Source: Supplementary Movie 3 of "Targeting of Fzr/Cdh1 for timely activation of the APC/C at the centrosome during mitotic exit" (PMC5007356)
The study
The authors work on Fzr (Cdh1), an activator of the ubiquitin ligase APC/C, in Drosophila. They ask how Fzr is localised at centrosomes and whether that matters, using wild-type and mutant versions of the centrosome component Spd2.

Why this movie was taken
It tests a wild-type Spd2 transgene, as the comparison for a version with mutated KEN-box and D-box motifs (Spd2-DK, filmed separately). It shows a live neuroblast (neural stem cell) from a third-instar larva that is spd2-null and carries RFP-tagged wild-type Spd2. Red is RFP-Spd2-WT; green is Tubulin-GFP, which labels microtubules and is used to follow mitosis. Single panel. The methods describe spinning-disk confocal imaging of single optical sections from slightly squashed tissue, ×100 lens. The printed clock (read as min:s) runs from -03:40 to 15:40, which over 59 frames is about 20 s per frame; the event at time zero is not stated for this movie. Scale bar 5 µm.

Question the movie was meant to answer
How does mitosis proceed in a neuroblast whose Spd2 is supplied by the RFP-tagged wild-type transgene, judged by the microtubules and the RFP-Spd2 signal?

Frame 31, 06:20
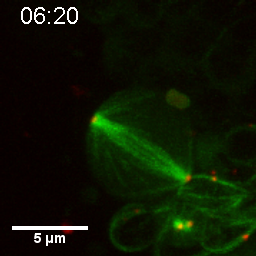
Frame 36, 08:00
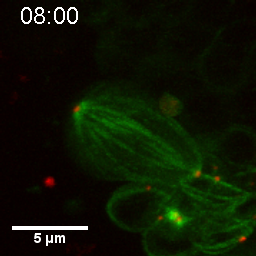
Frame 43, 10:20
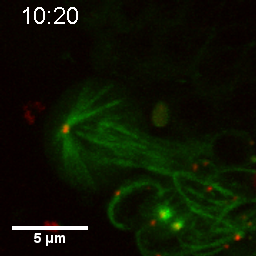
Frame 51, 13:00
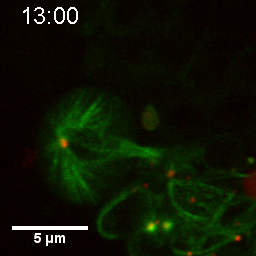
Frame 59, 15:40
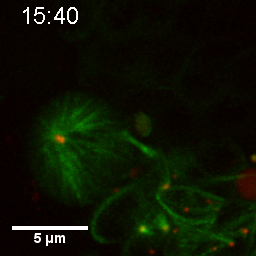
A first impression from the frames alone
Centrosome asymmetry appears only after anaphase: one centrosome regains Spd2 and a wide aster while its sister nearly falls silent, then partly recovers. Frames: at 08:00 both poles carry similar RFP-Spd2 and weak asters. By 10:20 the outer (neuroblast) centrosome has regained Spd2 and spread a broad fan, while the inner one is dim and almost without microtubules. From about 12:20 the inner one brightens and grows a few short microtubules. Known: one neuroblast centrosome stays active into interphase while the other loses pericentriolar material. Inference: the difference may start at anaphase or telophase, with Spd2 reloading at one pole while Cdk1 is falling and APC/C-Fzr should be rising. Recovery in the small daughter would then be a second loading phase, not simple shedding. A single optical section could mimic both the loss and the recovery.

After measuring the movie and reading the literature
Stem-cell centrosome regrows after division; its sister dips
In the one wild-type cell of this movie, the centrosome kept by a fly neural stem cell regains the scaffold protein Spd2 and a large microtubule fan after the chromosomes separate, while the one given to the small daughter loses about half its Spd2; its later partial recovery may be only a change of focus.

The test that would decide the second half of this finding, summed intensity through depth, cannot be run: these are single optical sections, one cell per movie.

When a fly neuroblast divides it keeps one centrosome that stays active as a microtubule organiser and passes the other to the small daughter. The first reader proposed that the difference begins only after anaphase and that the daughter's centrosome later recovers.

The split itself is there. At 08:00 both poles carry equal RFP-Spd2 (3664 and 3625). Over three minutes the neuroblast pole climbs to about 6000 and spreads a broad fan, while the daughter pole falls to about 1700 and loses its local microtubules; the ratio reaches 0.32. Because the poles move in opposite directions, bleaching cannot explain it. A split after anaphase is seen in 3 of 4 cells with RFP-Spd2: both wild-type cells (Movie 5 goes from 0.99 to 0.29) and one Spd2-DK cell with clipped pixels (Movie 6). Movie 4, also Spd2-DK, stays at 0.73-0.92.

"Only after anaphase" is wrong as stated. In Movies 3 and 5 the inner or basal pole is already weaker before anaphase, so the poles are equal only briefly. Published work also places centriolar asymmetry of Centrobin and Polo in early mitosis (PMC7433902).

The recovery is weak. It appears in 2 of 3 cells followed long enough, and in 1 of 2 wild-type cells: Movie 4 drops from about 2600 to 1404 and returns to about 2100, but Movie 5 only fades. In the main movie the signal jumps in one 20 s step as the spot begins to move fast; a neighbouring small spot dims at the same time; and the median of nearby centrosomes also dips and rises, which I had wrongly reported as steady. Gradual tubulin return and unchanged spot width favour real reloading, but some of that green belongs to a neighbour. I put true reloading at about one in three.

No cause was tested. GFP-Fzr returns to centrosomes after anaphase (Fig. 2e), but in other cells. A basal fall also in Spd2-DK cells argues weakly against degradation as sole cause; two cells per genotype cannot settle it.

The paper reports the interphase end state (Fig. 5e) and follows only apical centrosomes over time. I did not open Supplementary Fig. 9, which shows RFP-Spd2 in mitotic cells. The nearest paper opened is the same laboratory's study of Spd2 degradation and centrosome asymmetry (PMC10074082). What remains is timing detail on a known asymmetry, plus an unproven rebound.

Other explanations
1. Inner pole leaving and re-entering the focal plane (about 0.5 for the dip-rebound part). For: single section, step coincident with fast movement, neighbour-spot median also dips and rises, Movie 5 does not rebound. Against: tubulin recovers gradually after the Spd2 step, spot width unchanged, Movie 4 similar (its pole also moves). Not excluded.
2. Identity mix-up with close spots (about 0.15). Other red spots lie about 6-18 px away, a first automatic track lost the pole at f46-48, and the companion dims as the pole brightens. Against: frame-by-frame crops show one larger continuous spot.
3. Bleaching or display scaling as the cause of the split (<0.05): the poles move in opposite directions in the same frames.
4. Outer regain is focus only (about 0.1): it also rises in Movies 5 and 6, and in Movie 3 a growing fan accompanies it.
5. APC/C-Fzr degradation of Spd2 as sole cause of basal loss (about 0.15): a fall also occurs in the two Spd2-DK cells, one clipped and one followed by return. Two cells per genotype cannot test this.

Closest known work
Nearest: PMC10074082 (opened in passages), the same laboratory's follow-up. Same: Spd2, neuroblasts, apical/basal asymmetry; states that the daughter centrosome retains PCM and nucleation after mitotic exit; uses Spd2 FRAP in interphase. Differs: interphase focus; no post-anaphase two-pole Spd2 curve or GMC rebound in the passages read. Left as new: only the timing (brief equality around anaphase, then divergence) and the unproven rebound.
PMC7433902 (opened in passages): Centrobin and Polo asymmetry set in early mitosis, Cnb recruited again from anaphase/telophase. Differs: centriolar proteins, not PCM Spd2. It argues against asymmetry starting only after anaphase.
PMC4533225 (opened): Spd-2 flux in larval brain cells; mitotic exit asymmetry not found in the passages read.
Could not be opened: PMC3787375, PMC3072095, PMC2064249, PMC2835941. Rebollo 2007, Rusan & Peifer 2007 and Conduit & Raff 2010 are known here only as cited in PMC10074082, and may already show this time course.

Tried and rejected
Automatic tracking lost the inner pole at f46-48 and the outer one at f34-35; replaced by hand-seeded interpolated tracks. A seed error gave false near-zero basal values for Movie 4 f36-44 in a check, corrected in a check. Rejected: "asymmetry appears only after anaphase" (inner pole already weaker in Movies 3 and 5 before anaphase). Withdrawn: my earlier statement that neighbour centrosomes did not dip and rebound; their median partly does. Not run: summed Z-stack intensity, impossible with single sections. Movie 10's red channel is tubulin, so Spd2 cannot be read there.

